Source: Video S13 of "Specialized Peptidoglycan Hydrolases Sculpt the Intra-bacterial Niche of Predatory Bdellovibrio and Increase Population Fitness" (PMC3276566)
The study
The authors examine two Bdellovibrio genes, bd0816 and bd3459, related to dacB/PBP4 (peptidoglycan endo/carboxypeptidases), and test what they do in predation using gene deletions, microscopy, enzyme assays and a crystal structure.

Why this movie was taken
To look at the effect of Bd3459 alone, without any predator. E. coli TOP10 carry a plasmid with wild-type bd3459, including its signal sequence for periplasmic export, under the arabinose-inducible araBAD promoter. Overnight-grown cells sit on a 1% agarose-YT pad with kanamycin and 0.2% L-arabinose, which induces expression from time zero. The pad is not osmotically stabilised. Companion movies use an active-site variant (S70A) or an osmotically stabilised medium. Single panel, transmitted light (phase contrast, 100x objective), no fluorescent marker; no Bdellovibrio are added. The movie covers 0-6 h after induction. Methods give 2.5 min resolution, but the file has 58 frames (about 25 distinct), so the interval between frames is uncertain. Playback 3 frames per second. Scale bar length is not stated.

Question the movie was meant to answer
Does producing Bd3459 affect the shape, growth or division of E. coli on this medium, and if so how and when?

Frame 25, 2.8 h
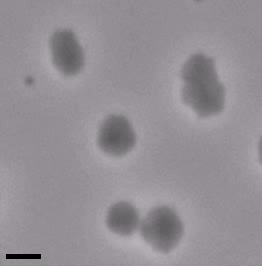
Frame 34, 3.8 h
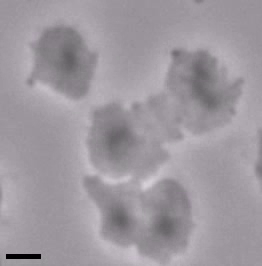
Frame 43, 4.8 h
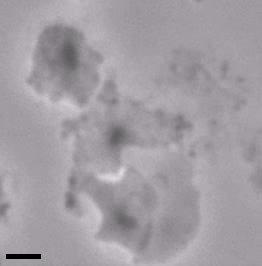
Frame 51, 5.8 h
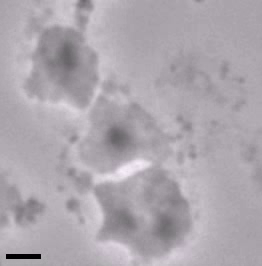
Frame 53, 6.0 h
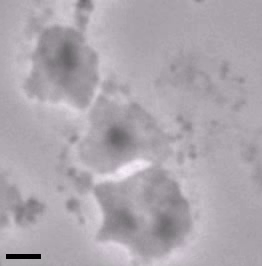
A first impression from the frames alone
A dark core disappears during extreme spreading and is back at the same place one image later. Seen: the cell has a core at 3.8 h. At 4.8 h it is a wide pale sheet with a fairly smooth edge and no core at that place. At 5.8 h a core is back at almost the 3.8 h position and the pair is more compact. Established: a lysed cell does not regain dense cytoplasm. Inference: a very thin layer of intact cytoplasm may flow out and drain back, guided by a pocket in the agar or an anchored remnant. That would make a pale sheet an unreliable sign of death. A focus change or the neighbour moving over the site are alternatives.

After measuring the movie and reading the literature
Pale, flattened bacterium looks dense again one image later
In one of five weakened E. coli cells the dark centre is missing in a single image, while the cell is a pale sheet, and a centre of about the same darkness is at the same spot in the next image, but the movie cannot show whether that cell recovered or its neighbour moved in.

E. coli making the Bdellovibrio enzyme Bd3459 lose their rod shape and spread over the agarose. In one of five cells the dark centre is missing while the cell is a pale sheet, and a centre is back one image later. This is in the pixels: -46.6 grey levels, then -15.6, then -50.8, while the three other surviving cells' cores stay between -41 and -60. Focus, drift and saturation do not explain it.

What cannot be shown comes first. There is no membrane marker, no label for either cell and no image between. The one identity test available failed: with the core masked, the right cell's texture before and after does not match better than chance, whereas its left neighbour's does.

The 58 frames are 8 distinct images, so the whole event is a single image. Fig. 6A's 6 h panel is the pale-sheet image, so the times are nominally 5, 6 and 7 h or later. If the last two images were swapped, this would be ordinary lysis. New debris, steadily rising brightness and three other cells favour the given order; the right cell itself and clearing debris elsewhere point the other way. I judge a swap unlikely.

Two readings remain close. Same-cell flattening and thickening (about 40%) is favoured by the sheet's continuous edge, absent at the lysed cell, by the core's old position and depth, and by the left neighbour losing almost no darkness while the right side regains it. Neighbour takeover of an emptied site (about 34%) is favoured by the failed texture match, and by the core site going pale under a supposedly intact cell. It would require the neighbour to more than double; the upper-left cell stayed level, but the middle cell's region rose 25%. Partial leak with resealing, a swap and optics share the rest. That cores sit at a fixed deep place in the agarose is only a suggestion, with mixed support.

It recurred in 0 of 2 other movies: three sites in S15, and S14, where all cells stay rods. The paper prints the pale image and describes swelling and lysis, but not the return; Fig. S8 is a protein gel. The nearest paper opened, PMC3869158, infers resealing in osmotically shocked E. coli but shows no sheet regaining a core. The case is real but is one cell in one image. Minute-scale imaging with cytoplasmic GFP and propidium iodide would decide it.

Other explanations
1. Sheet was an emptied cell and the left neighbour spread over the site, about 34%. For: masked texture shows no identity with the old right cell; left region was larger in f43 with a dark rim near x=157; 1 of 5 cells lysed. Against: left keeps its darkness, so it would have to more than double while the upper-left cell changed -2%; but the middle-cell region rose 25%, so this objection is not strong.
2. Partial leak, resealing and regrowth, about 12%. For: inferred in osmotically shocked E. coli (PMC3869158). Against: large recovery needed; no marker.
3. Images out of order (f51 before f43), single ordinary lysis, about 9%. For: right cell in f51 is closest to f34; Fig. 6A ends with f43; debris is lower in f51 at two sites. Against: new debris, brightness, three other cells.
4. Focus or phase optics alone, or other, about 5%. Against: neighbours sharp, outline changed. Shade-off may exaggerate the fading.

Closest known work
Nearest: PMC3869158 (opened): osmotically shocked E. coli can lose GFP yet stay phase dark, with inferred resealing. Same: phase appearance and membrane integrity can disagree. Differs: seconds, walled cells, no pale sheet regaining a core.
PMC4471898 (opened): compressed E. coli grow as ruffled pancakes, reversible over generations. Differs: imposed compression, wall present.
PMC7991099 (opened): amoeboid E. coli L-forms under a 0.7 µm ceiling. Differs: antibiotics, hypertonic medium; no loss and return of a core in passages read.
PMC8372035 (opened): bulging then lysis; no return of dense content in passages read.
PMC6463199, PMC7264237, PMC9603335: search lists only, not opened.
Left as new: one cell whose dense centre is missing for one image and present in the next.

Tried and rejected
Defocus, drift, saturation and repeated frames rejected as causes. Image swap tested with debris, brightness and image differences: unlikely, evidence mixed. Texture identity with the core masked: failed. Darkness conservation: failed, though phase contrast is not a mass measure. Core-at-rod-site against core-at-outline-centre: mixed; unusable for the touching pair, which segments as one object. Residue of a retracting sheet: one or two weak spots, inconclusive. Ten searches found no same event. The first version of this report overstated the fixed site and the texture match; both are narrowed here.

